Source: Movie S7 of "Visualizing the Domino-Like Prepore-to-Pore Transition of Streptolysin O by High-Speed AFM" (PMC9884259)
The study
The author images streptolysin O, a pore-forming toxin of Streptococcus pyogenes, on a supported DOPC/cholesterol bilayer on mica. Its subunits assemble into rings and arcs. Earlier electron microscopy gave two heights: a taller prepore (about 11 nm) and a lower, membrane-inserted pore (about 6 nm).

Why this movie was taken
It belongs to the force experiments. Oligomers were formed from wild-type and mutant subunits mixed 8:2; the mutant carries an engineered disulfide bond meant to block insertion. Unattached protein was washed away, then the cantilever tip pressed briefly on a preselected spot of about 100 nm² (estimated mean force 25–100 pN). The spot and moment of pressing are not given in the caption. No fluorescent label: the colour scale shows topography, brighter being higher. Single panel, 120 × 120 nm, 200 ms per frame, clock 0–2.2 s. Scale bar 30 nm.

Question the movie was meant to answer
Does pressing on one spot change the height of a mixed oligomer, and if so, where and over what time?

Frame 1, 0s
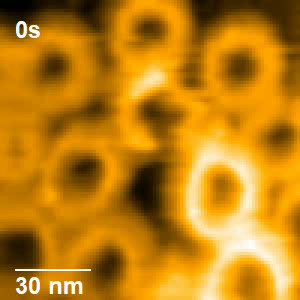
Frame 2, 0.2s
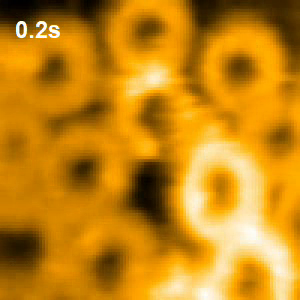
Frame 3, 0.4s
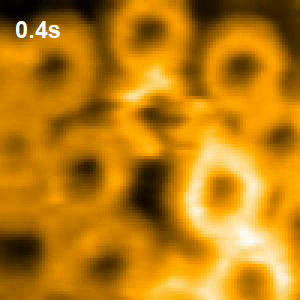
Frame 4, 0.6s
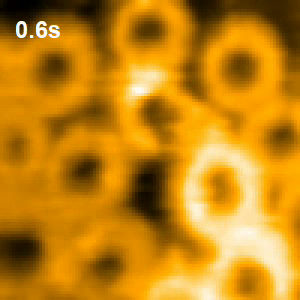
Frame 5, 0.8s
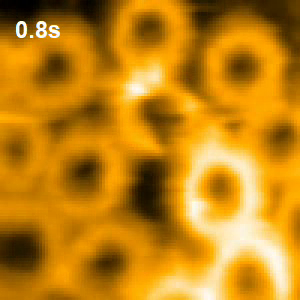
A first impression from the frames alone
Most rings in an 8:2 mixture are already low, so one or a few locked subunits may not veto lowering. Seen: most closed rings are low from the first frame, with smooth walls and no tall spots, and the pressed ring ends just as uniform. Inference: if a ring holds about 37 subunits, as in the related prepore cited in the notes, and mixing is random, about 7 should be locked. The chance of a ring with none is then about 0.8^37, or roughly 0.0003. Low rings should therefore usually contain locked subunits that were carried down. The two tall rings would need another explanation, such as more or clustered locks, late nucleation or mutual bracing. Unequal incorporation, incomplete disulfides or earlier scanning could also explain it.

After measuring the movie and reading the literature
Mixed rings insert despite some locked subunits
In a toxin mixture with one-fifth insertion-blocked subunits, 6 of 8 closed rings in this movie are already at the low height, which fits the source paper's own counts and conclusion that locked subunits are carried down by their neighbours.

Streptolysin O rings sit tall as prepores and drop when their hairpins enter the membrane. The first reader saw that most rings in an 8:2 wild-type/locked mixture are already low and argued that a few locked subunits cannot veto lowering. The decisive tests, mutant incorporation per ring and disulfide occupancy, cannot be run on the movies and I did not find them in the paper, so ring content is inferred.

What is seen: 6 of 8 closed rings are low in all 11 usable frames (ridge brightness 0.45-0.57) and 2 of 8 are tall (0.82-0.92 before the press). The pressed ring falls from 0.83 to 0.58 with a third of its wall still tall, then joins its neighbours at 0.54-0.56. Movie S6 at the same ratio has 4 of 7 low, and its pressed ring also joins the low class. Against the reader's wording, one open object keeps a bright cap, and one low ring beside it shows 4-8% bright angles late on.

The movies cannot give a fraction. Pooled, 10 of 15 rings are low, somewhat under the paper's 79-86% (P=0.19 and 0.048), which is expected if fields were chosen to include a tall target. S5 looks mostly low although the counted 4:6 population is mostly tall.

The interpretation is supported by the paper's counts: about 79% of 290 oligomers fully low at 10 min and 86% of 495 at 25 min, with about 2% partial, while mutant-only oligomers never lower. Under random mixing, a 37-subunit ring lacks mutants with probability 0.00026; making the low rings lock-free would need an effective mutant fraction under 1%. The response to ratio is broadly graded, though 5:5 exceeds 6:4 at 10 min. Earlier scanning is unlikely: the 3 unpressed tall rings in two movies stay tall. Partly unlocked mutants are not excluded.

None of this is new. The abstract states it, Fig. 4 counts it without pressing, the Discussion explains carried-down mutants, and the author ran the same random-mixing calculation. Suilysin showed the same trend in 2014, including at 4:1. Figs 1, 2, 3 and 6 add no hybrid count.

An open point remains: run length alone predicts nearly every 8:2 ring should lower, yet a minority stays tall. The author uses a kinetic barrier; two tall rings cannot test it.

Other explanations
1. Mutant hardly enters rings, or sorts into its own rings (about 0.08). For: incorporation not measured; 2 of 8 tall rings could be mutant-rich. Against: broadly graded response to mixing ratio; pressed-ring probability about 0.04, 0.19, 0.33 at 4:6, 6:4, 8:2; near-zero incorporation needed.
2. Disulfide incomplete or partly reduced (about 0.05). For: occupancy not reported. Against: hybrid proteins purified without DTT and mixed in DTT-free buffer; mutant-only rings never low. Not excluded: a few unlocked subunits that cannot start insertion alone but follow WT neighbours.
3. Earlier scanning pushed rings down (about 0.02). For: scan history before frame 1 unknown. Against: 1 of 1 unpressed tall ring here stays tall over 12 frames and 2 of 2 in S6; mutant-only rings did not lower when pressed (0 of 99; text).
4. Display artefact (below 0.01). Against: two separate levels, and the pressed ring moves from one to the other in 2 of 2 press movies.
5. Mutual bracing of the two tall rings: untested in general; the corner ring stayed tall after its neighbour dropped (1 case).

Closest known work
PMC9884259 (source, opened): same system, ratio, counts, model and conclusion.
PMC4381977 (Leung 2014, suilysin, opened): AFM of WT mixed with a disulfide-locked mutant; mostly prepores at 1:1, more pores with some prepores at 4:1 (same as 8:2), mostly pores at 8:1. Same dose dependence; differs in toxin and lipids, static images, no per-ring fractions in the passages read, and stresses trapping of WT.
PMC4714976 (PFO pressed, opened): locked-only prepores; no mixed rings in the passages read.
PMC11940705 (PFO hexamers, opened at passages): subunit coordination, no locked/WT mixing in the passages read.
Hotze 2002: cited by the source for hybrids forming pores; not opened.
Left as new: nothing beyond a brightness count of 8 closed rings in one movie.

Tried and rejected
Population fraction from the movies: rejected, because 6/8 and pooled 10/15 have wide intervals and fields were chosen for a tall target; S5 looks mostly low although only about 5-27% are low at 4:6. Are two tall rings unusual? No: P(6 or fewer low of 8) is 0.53 at 79% and 0.31 at 86%. The pooled count is lower than 86% (P=0.048), reported as against. Press frames dropped because of rescaled colours. No conversion to nm: no colour bar.

